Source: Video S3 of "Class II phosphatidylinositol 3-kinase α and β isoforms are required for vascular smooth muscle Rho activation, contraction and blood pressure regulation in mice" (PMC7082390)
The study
The authors ask what two related lipid kinases, the class II PI3-kinases C2α and C2β, do in vascular smooth muscle, using knockout mice and cultured human aortic smooth muscle cells treated with siRNA.

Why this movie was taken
It is one of four matching movies (control siRNA, C2α siRNA, C2β siRNA, both siRNAs). Here human aortic smooth muscle cells on a laminin-coated surface were transfected with siRNA against C2β only. They are loaded with the calcium indicator Fluo-8 (grey, brighter when intracellular calcium rises), which fills the cells and so also shows their outline. The calcium ionophore ionomycin (0.3 µM) is added at 1 min. Single panel, confocal, 37 °C; stated interval 10 s for 10 min, while the printed clock (h:min:s) runs from about 2 s to 11 min 12 s. No scale bar is visible. The frames carry no treatment label; identification rests on the file number and caption.

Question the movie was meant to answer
In cells depleted of C2β alone, how do Fluo-8 brightness and the area covered by each cell behave before and after ionomycin?

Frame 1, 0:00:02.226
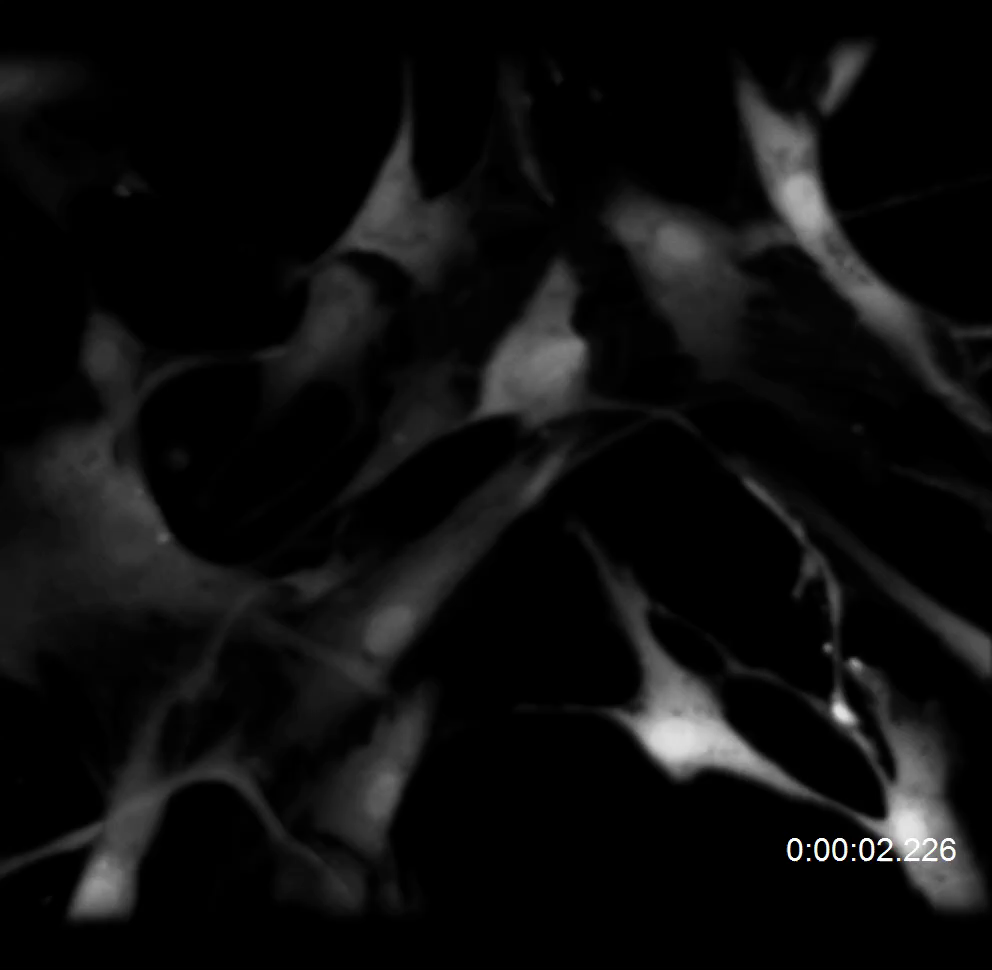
These are human aortic smooth muscle cells at rest, spread on laminin and joined in a loose network. Some are spindle-shaped, others broad and flat, and many send thin processes toward or across their neighbours. Integrins anchor such cells to laminin, and actin-myosin bundles pull against those anchors. In smooth muscle generally, a calcium rise activates calmodulin and myosin light chain kinase, which phosphorylates myosin light chain and starts contraction. Myosin phosphatase reverses this, and Rho-ROCK signalling restrains the phosphatase, so calcium alone does not set the force.

Ionomycin will carry calcium across membranes without a receptor, testing whether cells depleted of C2β can still turn a calcium rise into shortening. C2α remains in these cells and could support the response; the movie itself does not show how complete the knockdown is.

For now no ionophore is present, and the extended arms and wide gaps between cells indicate little net contraction. Fluo-8 differs greatly between cells and is strongest over nuclei and compact cell bodies. Because it is a single-wavelength dye, thickness and loading probably explain much of this, so each cell's later change in brightness will say more than its starting level. One thin, beaded process may belong to a retracting or unhealthy cell.

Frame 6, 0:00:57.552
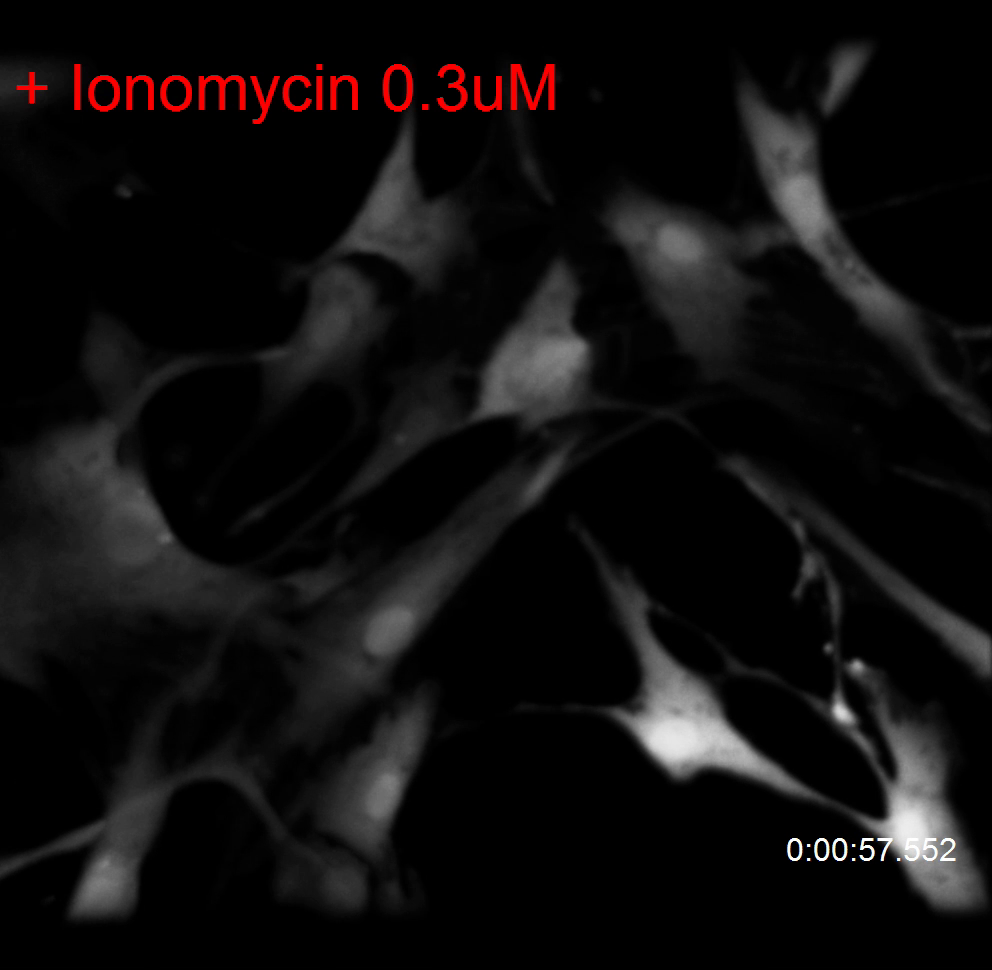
The cells hold a steady resting state through the minute before ionomycin. The spindle-shaped and star-shaped cells keep their outlines and long arms, and no cell shows a sustained Fluo-8 rise or a calcium wave, although transients shorter than the sampling interval could be missed. Plasma-membrane and reticulum calcium pumps probably balance leak, while adhesion to laminin balances resting actomyosin tension. Depleting C2β has therefore not caused obvious spontaneous contraction here.

Some higher-lying cells and processes fade while thin processes in the gaps and the broad cell's nucleus become clearer, which fits a small focal shift better than calcium loss or retraction. The beaded process stays largely in place, so active retraction now seems less likely.

Ionomycin is marked as added, but neither brightening nor shortening has begun. The drug must still mix and enter membranes before it can carry calcium in from outside and release it from stores.

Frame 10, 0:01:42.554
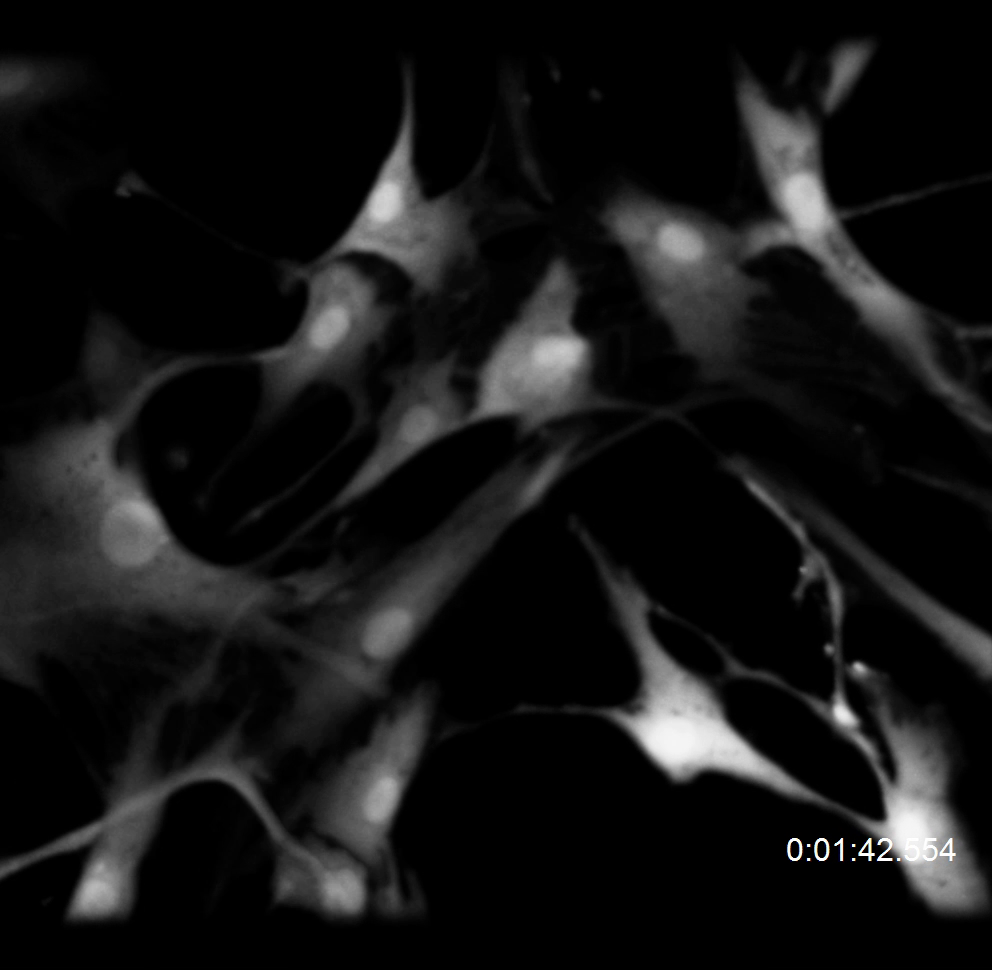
Ionomycin has begun to raise calcium inside the cells, about half a minute after it was added. Most cells first dim at 1:12, flat cells most, which fits a focal shift as the solution was added better than a calcium fall. It may hide the start of the rise, because the star-shaped and upper right cells are already brightening. Most cells return near their starting level by 1:22, then climb by 1:32 and further by 1:42. Cells in several parts of the network brighten in the same interval, with no wave passing between them, as expected if the ionophore acts on each cell directly. The delay probably reflects mixing, membrane entry and pumps that at first keep pace.

The rise is uneven: the upper cells and the broad left-hand cell respond clearly, while the long central spindle cell and the little cell above the broad one change little. Nuclei stand out most, probably because calcium enters through nuclear pores and the dye-filled nucleus excludes few organelles, but cytoplasm brightens too. The brightest cells may be too near saturation to show their full rise.

Cell outlines and arms hold, so calcium is rising ahead of any visible shortening. Myosin activation may be starting, but force has not yet overcome adhesion and cell stiffness.

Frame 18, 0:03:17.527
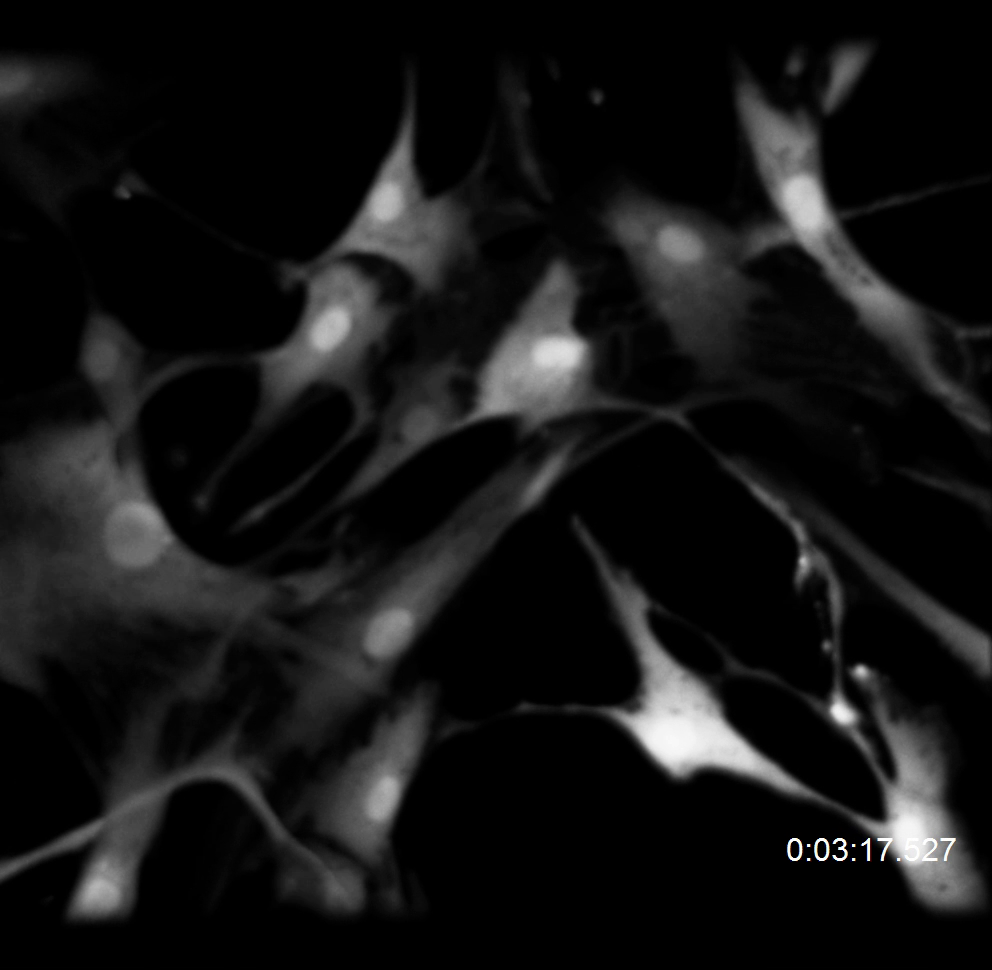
The cells have reached a calcium plateau that is beginning to sag in some of them, still with no clear shortening more than two minutes after ionomycin. In most cells Fluo-8 rises little after about 1:57. The little cell above the broad one is the last to respond: its nucleus and cytoplasm brighten by more than half between 1:42 and 1:57 and then hold. By 3:02 to 3:17 the signal has slipped back in the broad left-hand cell and several upper cells, while the compact central cell stays bright. Calcium pumps, mitochondrial uptake and emptying stores probably offset part of the ionophore leak, but bleaching could contribute. Such different courses in neighbours suggest that ionophore entry or calcium clearance differs between cells.

The spindle and star-shaped cells keep their long arms and the gaps between them, so area is essentially unchanged. Myosin may already be pulling against firm laminin adhesions without shortening the cells, or phosphatase may still be limiting light-chain phosphorylation; Fluo-8 cannot separate these. The lag alone does not implicate C2β, which needs the control movie.

The beaded process has shifted and thinned locally, making slow local remodelling or retraction plausible again.

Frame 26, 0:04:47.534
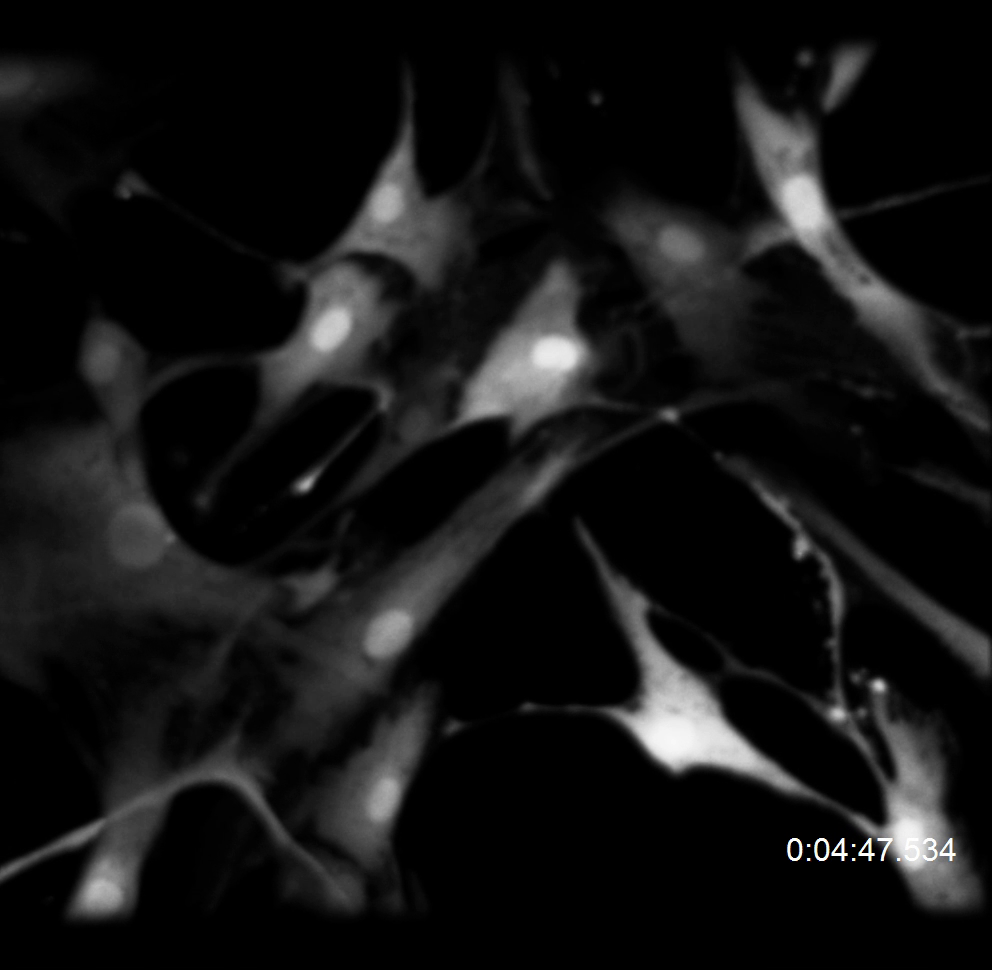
The cells now show their first clear shortening, about three minutes after ionomycin, but it is confined to thin processes rather than cell bodies. An arm of the upper left cell, lying across the gap, pulls straight by about 4:02. Its far end then draws back, losing over a third of the arm's length by 4:47, mostly before 4:37. This sequence suggests tension built up against a laminin adhesion until it gave way. The faint trail left behind fits a partly detached tip. Over the same period the fine thread rising from the little cell above the broad one shrinks to a stub, so more than one anchor is failing. Fluo-8 becomes strong in the swollen arm tip, probably because cytoplasm gathers there, though a local calcium rise is possible. Actomyosin may supply the pull, while calcium-activated calpain, which cuts adhesion proteins such as talin in other cells (PMC3319578), could weaken the anchor.

The beaded process stays continuous while its side branch rounds into a bead, and the tip of the neighbouring lower cell withdraws slightly, shedding bead-like pieces, so ionophore stress may contribute. Most cell bodies keep their area while Fluo-8 continues to sag in the broad cell, so shortening does not simply follow peak calcium.

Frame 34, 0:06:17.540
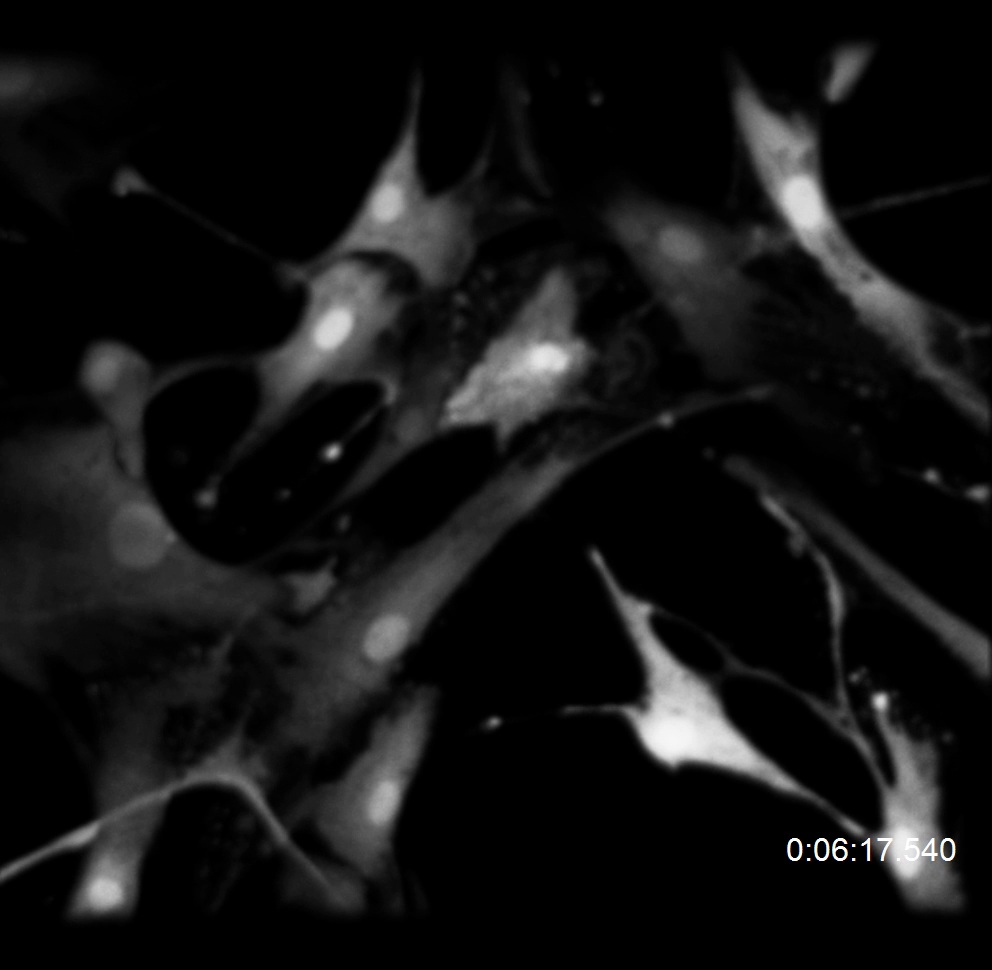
Shortening now spreads to several cells and reaches some cell bodies, more than four minutes after ionomycin. The bright star-shaped cell holds nearly still until about 5:42, then draws in both its upper and its side arm by 6:17, the side arm ending in a bright bead. The small cell above the broad one pulls in its pointed top and rounds, and the lower-right cell narrows slightly. Sustained actomyosin tension is probably defeating laminin adhesions one by one, so each cell shortens when its own anchors fail.

The compact central cell instead crumples: from about 5:22 its lower-left side becomes lumpy, then folds spread across the body and the nucleus shifts slightly, with little area lost. Cortical contraction could buckle it, but calcium-driven blebbing or injury is equally plausible. The very thin, dim cell sheet beside it breaks into rows of small vesicles over the same period, and a dim process near the right-hand spindle collapses into bright beads, so fragmentation starts in the thinnest parts.

The beaded process stays intact and smooths as its side beads shrink, which fits slow retraction better than degeneration. The broad and long spindle cells barely shorten, so the response without C2β remains partial and uneven, not absent.

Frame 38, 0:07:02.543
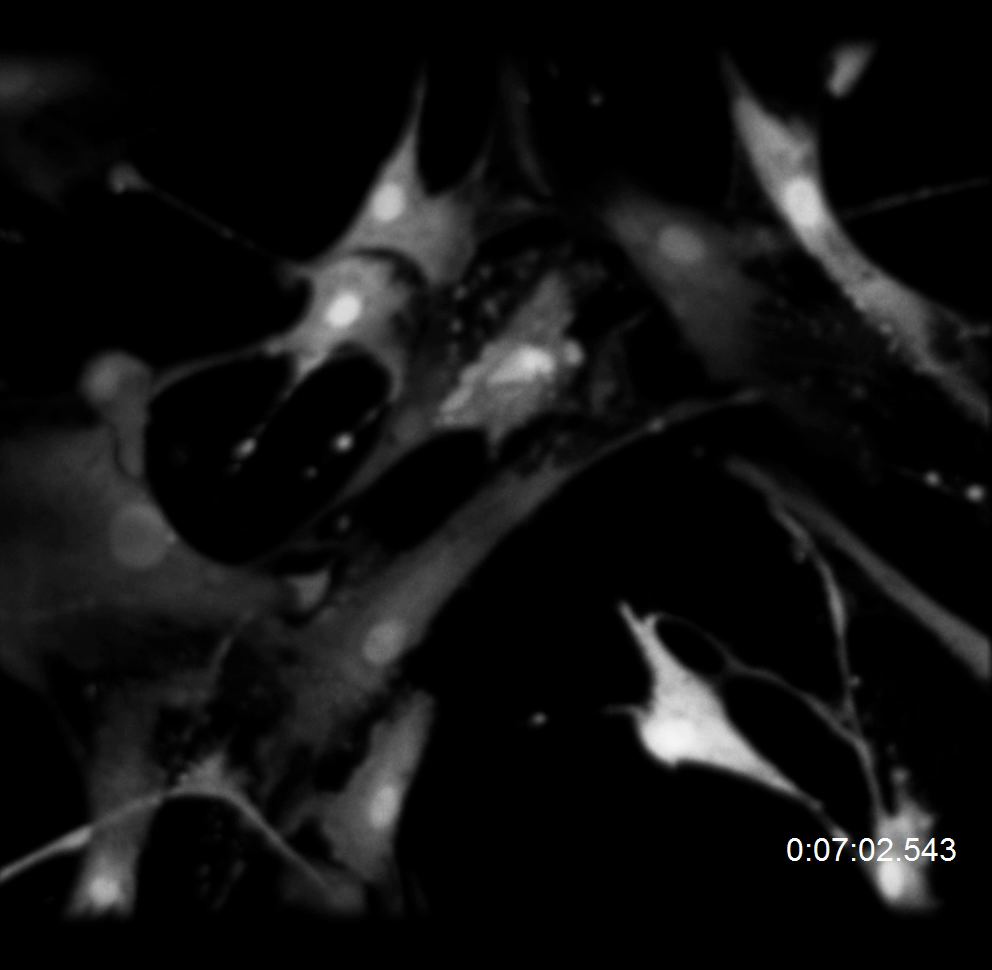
Contraction now moves from arms into cell bodies, in steps that differ between neighbours. The lower-right cell, which had only narrowed, pulls its upper end back toward its nucleus, mostly after 6:37, leaving small beads behind. The upper left cell gathers in its tapered lower body over the same period; its nucleus shifts upward and only a thin, bead-tipped thread still crosses the gap. Such jumps fit anchors failing under sustained tension. The star-shaped cell instead draws in its upper arm steadily, and its side arm thins until the bead looks detached, although a thread too fine to see may remain.

The compact central cell grows lumpier and bulges at its right edge, making blebbing or injury more likely than simple contraction. Margins also become ragged in the lower central cell and beaded in the upper right cell.

Fluo-8 stays high in the star-shaped cell without a general new rise, so the shortening follows prolonged rather than freshly rising calcium. The broad cell still holds its area.

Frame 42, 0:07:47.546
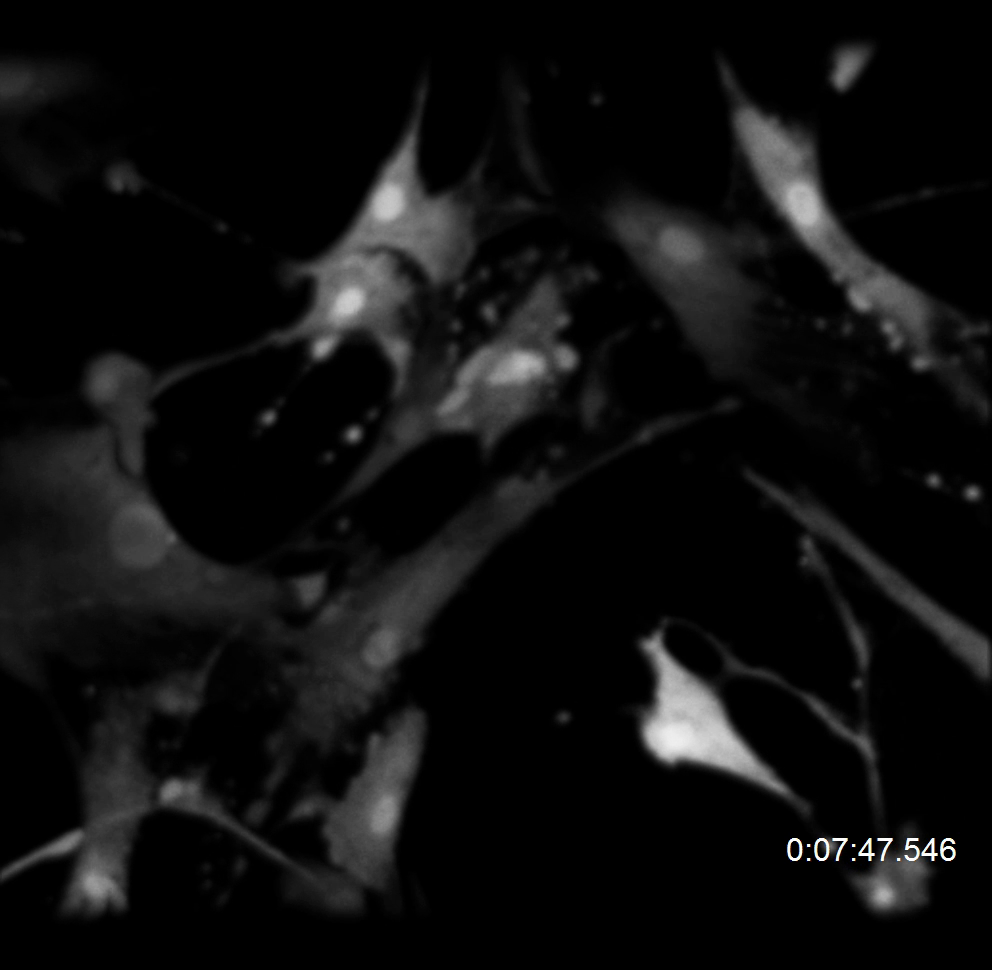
Most of the cells now keep contracting, and even the long spindle cells begin to give way at their ends. The lower-right cell makes the largest change: its body draws back toward the lower edge of the field, losing about a third of its remaining visible area. The central spindle's far tip thins and draws back slightly, as does the upper tip of the spindle on the right. The branched process beside that tip loses its upper contact by about 7:37 and shortens steadily. The upper left cell compacts its tapered body into a small bulb, and the star-shaped cell's upper arm shrinks to a stub. That cell's side bead follows its retreating edge, so a thread too fine to see probably still connects them, rather than the bead being detached.

Blebbing also becomes clearer. Rounded blebs grow along the upper right cell's lower margin, and the compact central cell's edge bulge becomes rounder. Myosin pressure on a weakened cortex could produce both blebs and shortening, but calcium injury remains possible.

Fluo-8 falls in the upper right cell and in what remains of the lower-right cell, perhaps through calcium extrusion, dye leakage or loss of focus. The broad cell still keeps its area.

